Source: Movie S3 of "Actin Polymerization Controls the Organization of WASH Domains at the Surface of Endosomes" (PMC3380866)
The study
WASH is a protein complex on endosomes that activates the Arp2/3 complex, which builds branched actin networks. The authors disturb actin in cultured 3T3 cells, with drugs or by depleting Arp2/3, and use quantitative imaging to ask what actin does to WASH on endosomes.

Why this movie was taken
To follow WASH live in cells depleted of the Arp2/3 complex by siRNA against its p34Arc subunit (label: siRNA p34Arc). Cells stably express GFP-WASH (green); fluorescent transferrin added to the medium (red) is taken up and labels sorting and recycling endosomes. Single panel, live spinning disk confocal; each frame is a projection of 2 planes 0.5 µm apart. One frame per second, printed clock 0 to 59 sec. Scale bar 10 µm. No control cell is shown. The legend does not say whether nocodazole (microtubule depolymerisation, used in some other experiments) was present here.

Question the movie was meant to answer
In Arp2/3-depleted cells, what do the GFP-WASH structures look like, how do they sit relative to the transferrin signal, and how do they behave over one minute?

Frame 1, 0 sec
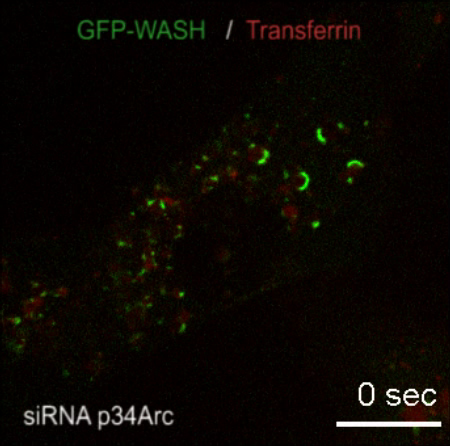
Sorting endosomes in this 3T3 cell take in transferrin with its receptor and recycle it to the surface, partly through tubular carriers. The WASH complex sits on their cytosolic face, normally in small patches, where it activates Arp2/3 to build branched actin. That actin is thought to help carriers pull away and to organise the membrane domains from which they leave. Here siRNA against p34Arc should leave WASH with little Arp2/3 to activate, so the movie asks how WASH arranges itself when its actin output is reduced.

WASH is still on endosomes, so its recruitment does not appear to need normal Arp2/3 levels. Beside and beyond one end of the dark oval that is probably the nucleus, four endosomes carry WASH as continuous curved segments about 1.5 to 2 µm long. Each seems to cover one side of a rounded, enlarged endosome, with faint transferrin in or near the hollow of the curve. A much smaller, dimmer WASH patch lies across the transferrin from each arc, about 1.6 to 2.2 µm away, either on the same endosome or on a close neighbour. Most WASH there has therefore gathered into one dominant domain. In other work, impaired actin polymerisation lets small domains coalesce into one (PMC8047104), and coalescence is the likely origin here, although that step is not seen. Elsewhere, WASH forms small dots beside or partly overlapping transferrin spots, so the cell's endosomes are not all affected alike, and without a control cell the difference from normal cannot be measured.

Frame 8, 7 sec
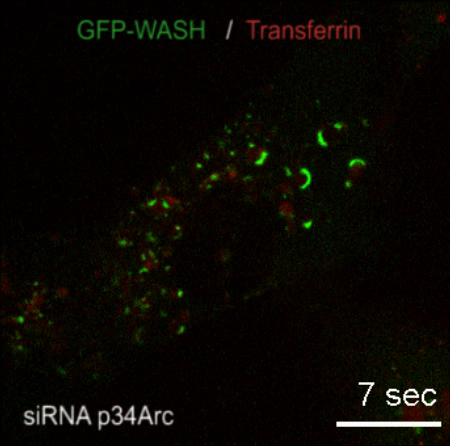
The large WASH domains hold together as stable membrane territories: over these 7 seconds none of the four visibly splits, spreads around its endosome or is lost. Each shifts by only a fraction of a micrometre, keeping its curvature and its place beside the transferrin, so WASH probably moves with the endosome it coats. The domain on the endosome nearest the nucleus's upper flank straightens slightly, which could be a small rotation as easily as a change in the domain. Stable shape does not mean fixed molecules, since WASH could still exchange within it.

On the endosome farthest from the nucleus, the transferrin body draws out from about 3 seconds into a tapering extension roughly twice as long as wide. The cap stays on the broad end and the small WASH patch sits at the narrow tip. Either the endosome is being pulled into a tubule with WASH at its end, or a small WASH-bearing endosome is tethered there; the images cannot separate these. No carrier breaks off.

A compact WASH patch beyond the nucleus moves about 0.75 µm toward it, and a nearby transferrin-rich endosome also shifts, so endosomes remain mobile although Arp2/3 should be depleted. What moves them cannot be told here.

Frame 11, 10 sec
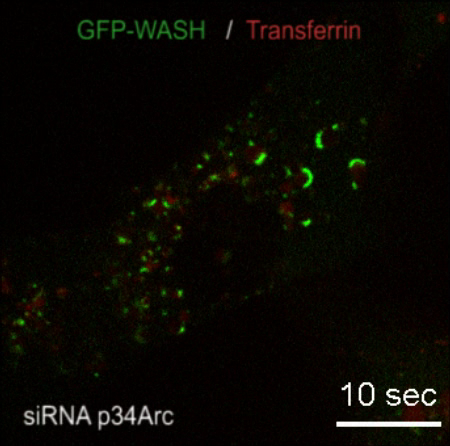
The large WASH domains keep their shape and side of the endosome for another 3 seconds, while the small patch on the farthest endosome swings with the transferrin extension that reaches it. The cap stays almost still over the broad end. The patch shifts about 0.6 µm, mostly in the last 2 seconds, and ends almost directly across from the cap. The extension turns by about 20 degrees in the same sense, so its axis keeps pointing at the patch. Rotation of the whole endosome would have swung the cap too. The likelier reading is a flexible extension of one endosome that bends with WASH at its tip, although a tethered neighbour being dragged past would look similar. The patch does not join the cap, so coalescence remains unseen.

At the neighbouring arc nearest the upper edge of the cell, the arc and its companion patch shift together by about 0.3 µm. That supports the idea that both sit on one endosome, which would then carry two distinct WASH domains, although two endosomes tethered together would move the same way.

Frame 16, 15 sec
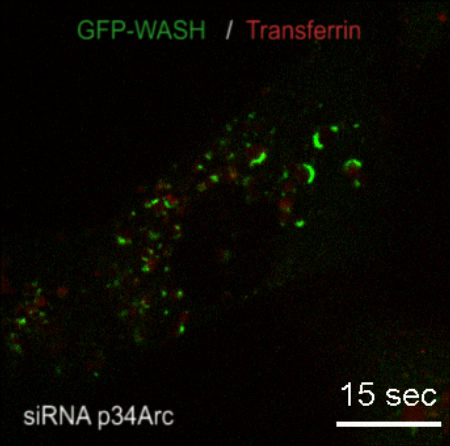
Endosomes keep moving while their large WASH domains persist. The compact WASH patch beyond the nucleus continues toward it at a nearly steady pace, about 0.7 µm in 5 seconds. The transferrin endosomes ahead of it shift less, so it is not just drifting with them. That is slower than typical motor-driven runs in other cells, so it may be hindered transport or being pulled by a neighbour; motors and microtubules are not visible here.

The WASH segment nearest the nucleus's upper flank lengthens by roughly 0.3 to 0.4 µm. The domain may have spread, or the endosome may have turned to show it more edge-on; no patch is seen joining it.

On the farthest endosome, the transferrin extension shortens and the body becomes rounder, so the tubule-like shape was transient and may have been drawn back. The cap and body move together by only about 0.25 µm. The opposite patch moves 0.3 µm the other way and is left beside the body rather than at the tip of an extension, with no WASH-tipped carrier seen to leave. In contrast, the upper arc and its companion again shift together, by about 0.2 µm, strengthening their physical link.

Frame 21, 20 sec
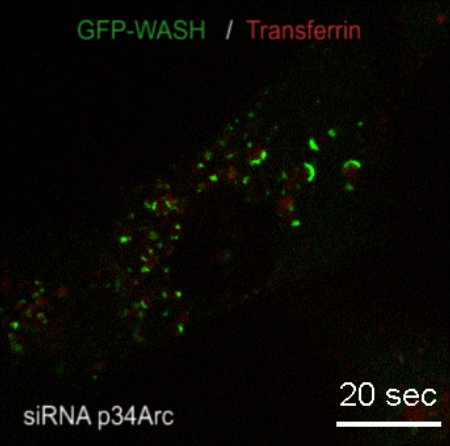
The large WASH domains persist, but two of them now change shape. On the endosome nearest the cell's upper edge, the arc shortens within about 4 seconds from roughly 1.5 to 1.2 µm and loses most of its curve. About a third of its WASH signal goes as well, while the neighbouring arcs keep theirs. Simple contraction into a denser domain should have kept the signal, so the endosome has more likely tilted, carrying part of the domain out of the thin imaged slice; local WASH loss is possible, but no fragment is seen leaving. The arc and its companion patch still travel together, by about 0.5 µm, so their link holds. Beside the nucleus's upper flank, the WASH segment bends more tightly around its transferrin-containing endosome and thins in the middle to about half the brightness of its two ends. This suggests a flexible membrane domain that is close to dividing or seen at an angle, but not yet a split.

On the farthest endosome, the small patch moves about 0.8 µm along the far side while the cap barely shifts. Staying so close favours a shared membrane or a tether over a chance passer-by. The compact patch beyond the nucleus slows, covering only about 0.4 µm, as expected of hindered transport.

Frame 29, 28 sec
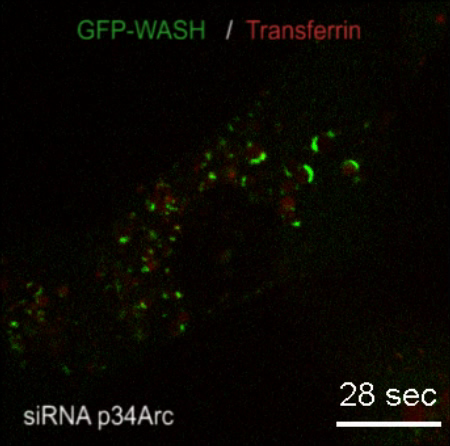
The large WASH domains turn out to be deformable but cohesive. The arc nearest the cell's upper edge curves again around faint transferrin and lengthens slightly, from about 1.1 to 1.3 µm, but it recovers little of the WASH signal it had lost. The endosome has probably turned, with part of the domain still outside the slice; some real loss cannot be excluded. Its companion patch draws closer, from about 2.1 to 1.85 µm, with transferrin between them, so the two domains keep facing each other while the endosome flexes or turns. The segment beside the nucleus's upper flank nearly divides at about 22 seconds, then partly fills in by 28, so its two bright parts did not become a split.

On the farthest endosome, the cap shifts from the top of the transferrin body toward one side, while the small patch moves about 1 µm and dims. They move around the endosome in opposite senses, narrowing the gap between them, which simple rotation of a rigid endosome cannot produce. Probably the domains slide within the membrane, or a tethered neighbour moves; they have not fused.

The compact patch beyond the nucleus advances about 0.35 µm more until 23 seconds, then slips back about 0.4 µm beside the transferrin endosomes, as if it had met an obstacle or reached the end of a tether.

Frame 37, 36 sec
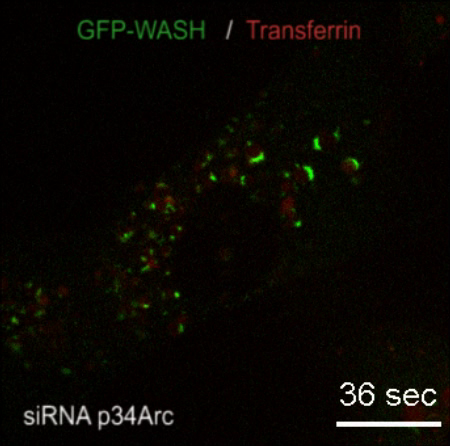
The large WASH domains remain cohesive and separate from their smaller partners, while the spacing within pairs changes. On the endosome nearest the cell's upper edge, the companion patch moves about 0.5 µm away from the nucleus while the arc moves only about 0.2 µm. This returns them to the roughly 2.1 µm spacing they held for most of the first 20 seconds, with transferrin between them. The link therefore behaves like a flexible endosome, or an elastic tether, that was briefly compressed rather than like two unrelated bodies. The patch also looks more elongated.

The patch opposite the neighbouring arc stretches at about 30 seconds into a strand nearly 1 µm long that points at the arc, then draws back into a compact patch by 36 seconds. A gap remains throughout, so even this reach does not become fusion.

On the farthest endosome, the earlier convergence stalls and the patch grows fainter without joining the cap, probably leaving the imaged slice or bleaching. In the last 2 seconds the cap slides farther round its transferrin body, away from the nucleus, and begins to shorten and dim.

The compact patch beyond the nucleus shifts only about 0.2 µm, with no further approach to the nucleus, which fits restraint by a tether or obstacle.

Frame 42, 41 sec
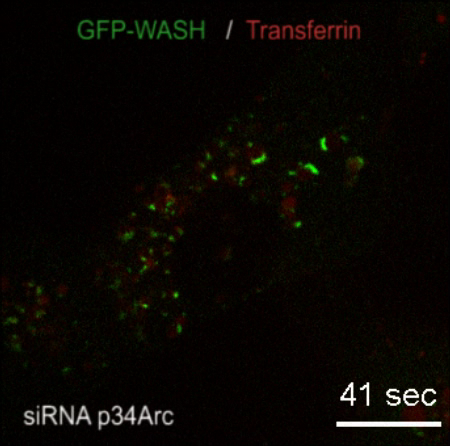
The WASH cap on the farthest endosome loses its sharp outline over about 4 seconds, while the transferrin inside stays visible. The crisp arc first shrinks to a shorter piece, then gives way to a faint WASH haze over the transferrin body with a weak spot at its edge. The endosome has probably turned so that the cap is seen more face-on or partly leaves the slice; the steady transferrin argues against the whole endosome going out of focus. Dispersal in the membrane cannot be excluded. Release is less likely, because WASH appears unable to detach when actin polymerisation is impaired in other work (PMC8047104). Bleaching alone is unlikely because neighbouring arcs stay bright.

The neighbouring domain nearer the nucleus swings round its transferrin-containing endosome, from the side facing away from the nucleus toward the cell's upper edge, and flattens. Its small opposite patch moves about 0.5 µm toward the endosome instead of swinging with it, so rigid rotation does not explain both.

The upper arc and its companion travel about 0.6 to 0.8 µm together away from the nucleus, keeping a 2.1 µm spacing while the line between them pivots by about 10 degrees, as expected of two domains on one turning endosome.

Far out in the cell's extension, a transferrin carrier without visible WASH runs about 2.5 µm inward over 3 to 4 seconds and stops about 0.7 µm from another carrier waiting there. Fast transport thus continues at the periphery. The compact WASH patch stays put.

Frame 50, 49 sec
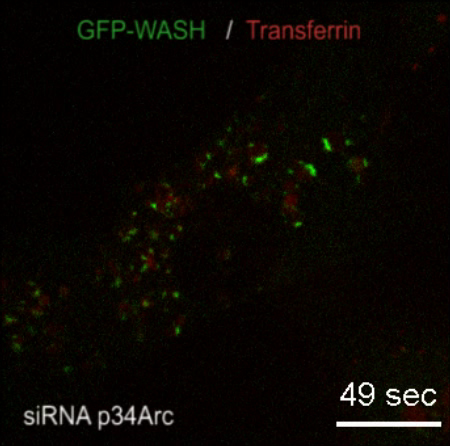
The WASH left on the farthest endosome, outermost of the four, now shows as small separate patches at the edges of its transferrin body: one on the side away from the nucleus, a weaker one opposite, and one just below. WASH signal there is roughly half of what it was at 34 seconds and has stopped falling, so not all WASH was lost. The endosome may have turned, or the cap may have broken up. The lowest patch could be the faded companion returning. No cap has re-formed.

On the far side of the nucleus, a smaller WASH domain does separate. Already spread into a bar about 1.4 µm long by 44 seconds, it parts into two ends roughly 0.8 µm apart at 48 to 49. It may have divided, or two domains lying over each other may have turned into view.

The neighbouring arc reverses part of its swing, turning back toward the side facing away from the nucleus, so these domains wobble in both directions. The upper arc straightens, and it and its companion move on by about 0.3 to 0.5 µm, pivoting another 10 degrees at constant spacing.

In the cell's extension, the two transferrin carriers touch at 42 seconds, appearing as one elongated body, then move apart to about 2.2 µm, one toward the nucleus and one outward. They were distinct before contact, so this is a brief meeting, not division of a single carrier. The compact WASH patch stays put.

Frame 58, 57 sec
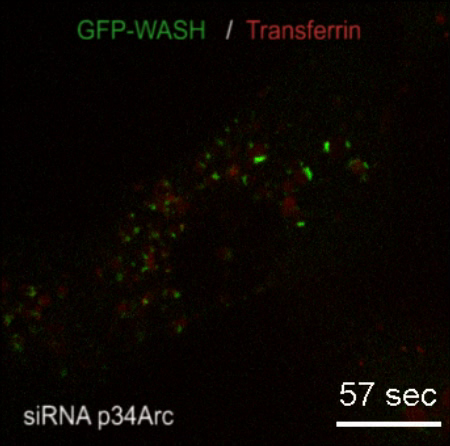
The WASH domains are still large and confined to one side of their endosomes near the end of the minute, although the three sharp ones now look shorter, straighter and dimmer. The upper arc goes from about 1.2 to 0.8 µm, and the segment beside the nucleus's upper flank flattens. GFP-WASH fades across the whole cell at the same time while transferrin holds, so bleaching probably explains much of the shrinkage, with turning of the endosomes adding to it; the upper arc dims somewhat more than the rest. WASH loss from these domains in particular is therefore not shown. The upper arc's companion shifts with it by about 0.2 µm, still across the transferrin.

The neighbouring domain continues its return swing and now faces away from the nucleus. On the farthest endosome, WASH remains in separate weak patches, and the lowest slides about 0.5 µm outward. Its cap does not re-form within 8 seconds, which makes a brief tilt less convincing and leaves dispersal or break-up possible.

On the far side of the nucleus, the two WASH patches that parted stay distinct and end about 1.1 µm apart, so that separation lasts.

The compact patch drifts back about 0.3 µm from the nucleus, as a tethered endosome might. Of the two peripheral transferrin carriers, the outer one darts about 1.5 µm outward in one second and then pauses, a speed that suggests motor transport; the inner one moves toward the nucleus and fades from view. No large domains visibly fuse.

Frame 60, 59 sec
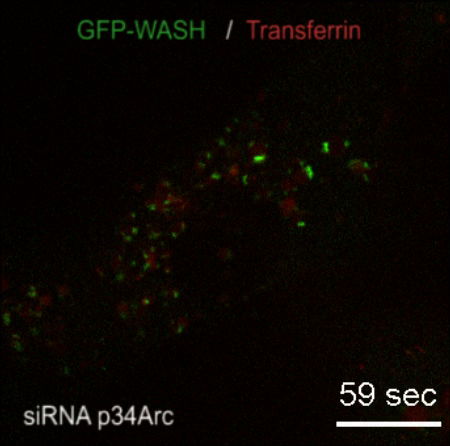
The sorting endosomes end the minute with their WASH still gathered into a few large, one-sided domains beside transferrin, and in these last 2 seconds they mostly just jostle. The upper arc and the neighbouring domain look more uneven along their length, but similar unevenness has reversed before and no piece separates. The arc's companion stays across the transferrin. On the farthest endosome, WASH remains as weak patches that shift about 0.2 µm with the transferrin body, and the cap has not returned. The compact patch holds its place.

Well away from these endosomes, perhaps in a neighbouring cell, two transferrin carriers without visible WASH draw from about 1.5 to 1 µm apart and become elongated, probably as mobile tubules; they are not seen to fuse.

Over the minute, reduced Arp2/3 is therefore compatible with WASH recruitment, large cohesive domains and continuing endosome movement. Whether the depletion caused the large domains needs a control cell.

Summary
Sorting endosomes recycle transferrin, and WASH on their cytosolic face normally activates Arp2/3 to build branched actin. In this cell, where siRNA should deplete Arp2/3, WASH remains on endosomes. At 0 sec, four endosomes beside and beyond one end of the nucleus carry curved WASH domains about 1.5 to 2 µm long beside faint transferrin, each with a small patch across from it, while smaller patches mark endosomes elsewhere.

Three large domains persist to 59 sec. They bend, swing and shorten. The upper arc loses about a third of its signal at 16 to 20 sec while its neighbours do not, so turning within the thin slice is likely. The later shortening of all three accompanies fading of GFP-WASH across the cell with transferrin steady, so bleaching probably contributes. The farthest endosome loses its cap and about half its WASH signal between 34 and 44 sec, and shows only weak, separate patches from 49 sec.

Endosomes stay mobile: a compact WASH patch approaches the nucleus by about 1.5 µm in 15 seconds, slows, then slips slightly back after 23 sec. In the cell's extension, two transferrin carriers meet at 42 sec and part again, with runs of about 1 µm per second or more. No large WASH domains visibly fuse, but one smaller patch across the nucleus parts into two (44 to 57 sec).

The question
The movie answers clearly for the cell shown. The largest WASH structures are continuous, one-sided arcs bordering transferrin-containing endosomes rather than overlapping them fully (0, 15 and 28 sec). Smaller patches lie beside transferrin or partly overlap it. Three arcs stay cohesive while moving and changing shape (0 to 59 sec); the fourth disperses, breaks up or turns out of view (35 to 59 sec).

It answers only partly what Arp2/3 depletion does. Without a control cell or a measure of knockdown, the large domains cannot be attributed to depletion. They do resemble the crescents in this paper's latrunculin movie, and in another of its movies separate WASH patches on Rab5-enlarged endosomes join into one crescent over several minutes in latrunculin. One minute here is too short to expect that, and it is not seen. Nocodazole is not on the printed label, unlike in the latrunculin crescent movie, where WASH endosomes are scattered and almost still. In other cells nocodazole nearly abolishes endosome movements longer than 1 µm (PMC3167862), so the long carrier runs here suggest that microtubules are intact.

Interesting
First, the upper arc and a small patch face each other across transferrin, stay about 2 µm apart all minute, and pivot together by about 20 degrees between 36 and 49 sec without merging. One endosome may hold two WASH domains kept apart by something other than branched actin, or too slow to coalesce in a minute. Moderately sure; a membrane marker with fast 3D imaging would show whether the membrane is shared, and bleaching one domain would test exchange between them.

Second, the farthest endosome draws out a transferrin extension with a WASH patch at its tip (3 to 10 sec), which then shortens without a WASH-tipped carrier seen to leave. Pulling may continue while scission fails when Arp2/3 is low; in other work, motors still pull endosomal membrane when branched actin is impaired (PMC8047104). Low confidence from one event and a possible tethered neighbour; counting extensions and scissions in control and depleted cells with a membrane marker would test it.

Third, that endosome's cap gives way to separate patches while its transferrin stays visible, and a smaller domain elsewhere parts in two. WASH domains may therefore be able to break up with little Arp2/3, although WASH appears unable to detach when actin polymerisation is impaired (PMC8047104). Low confidence, since rotation could explain both; 3D imaging of total WASH per endosome, with a second WASH-complex subunit labelled, would separate these.

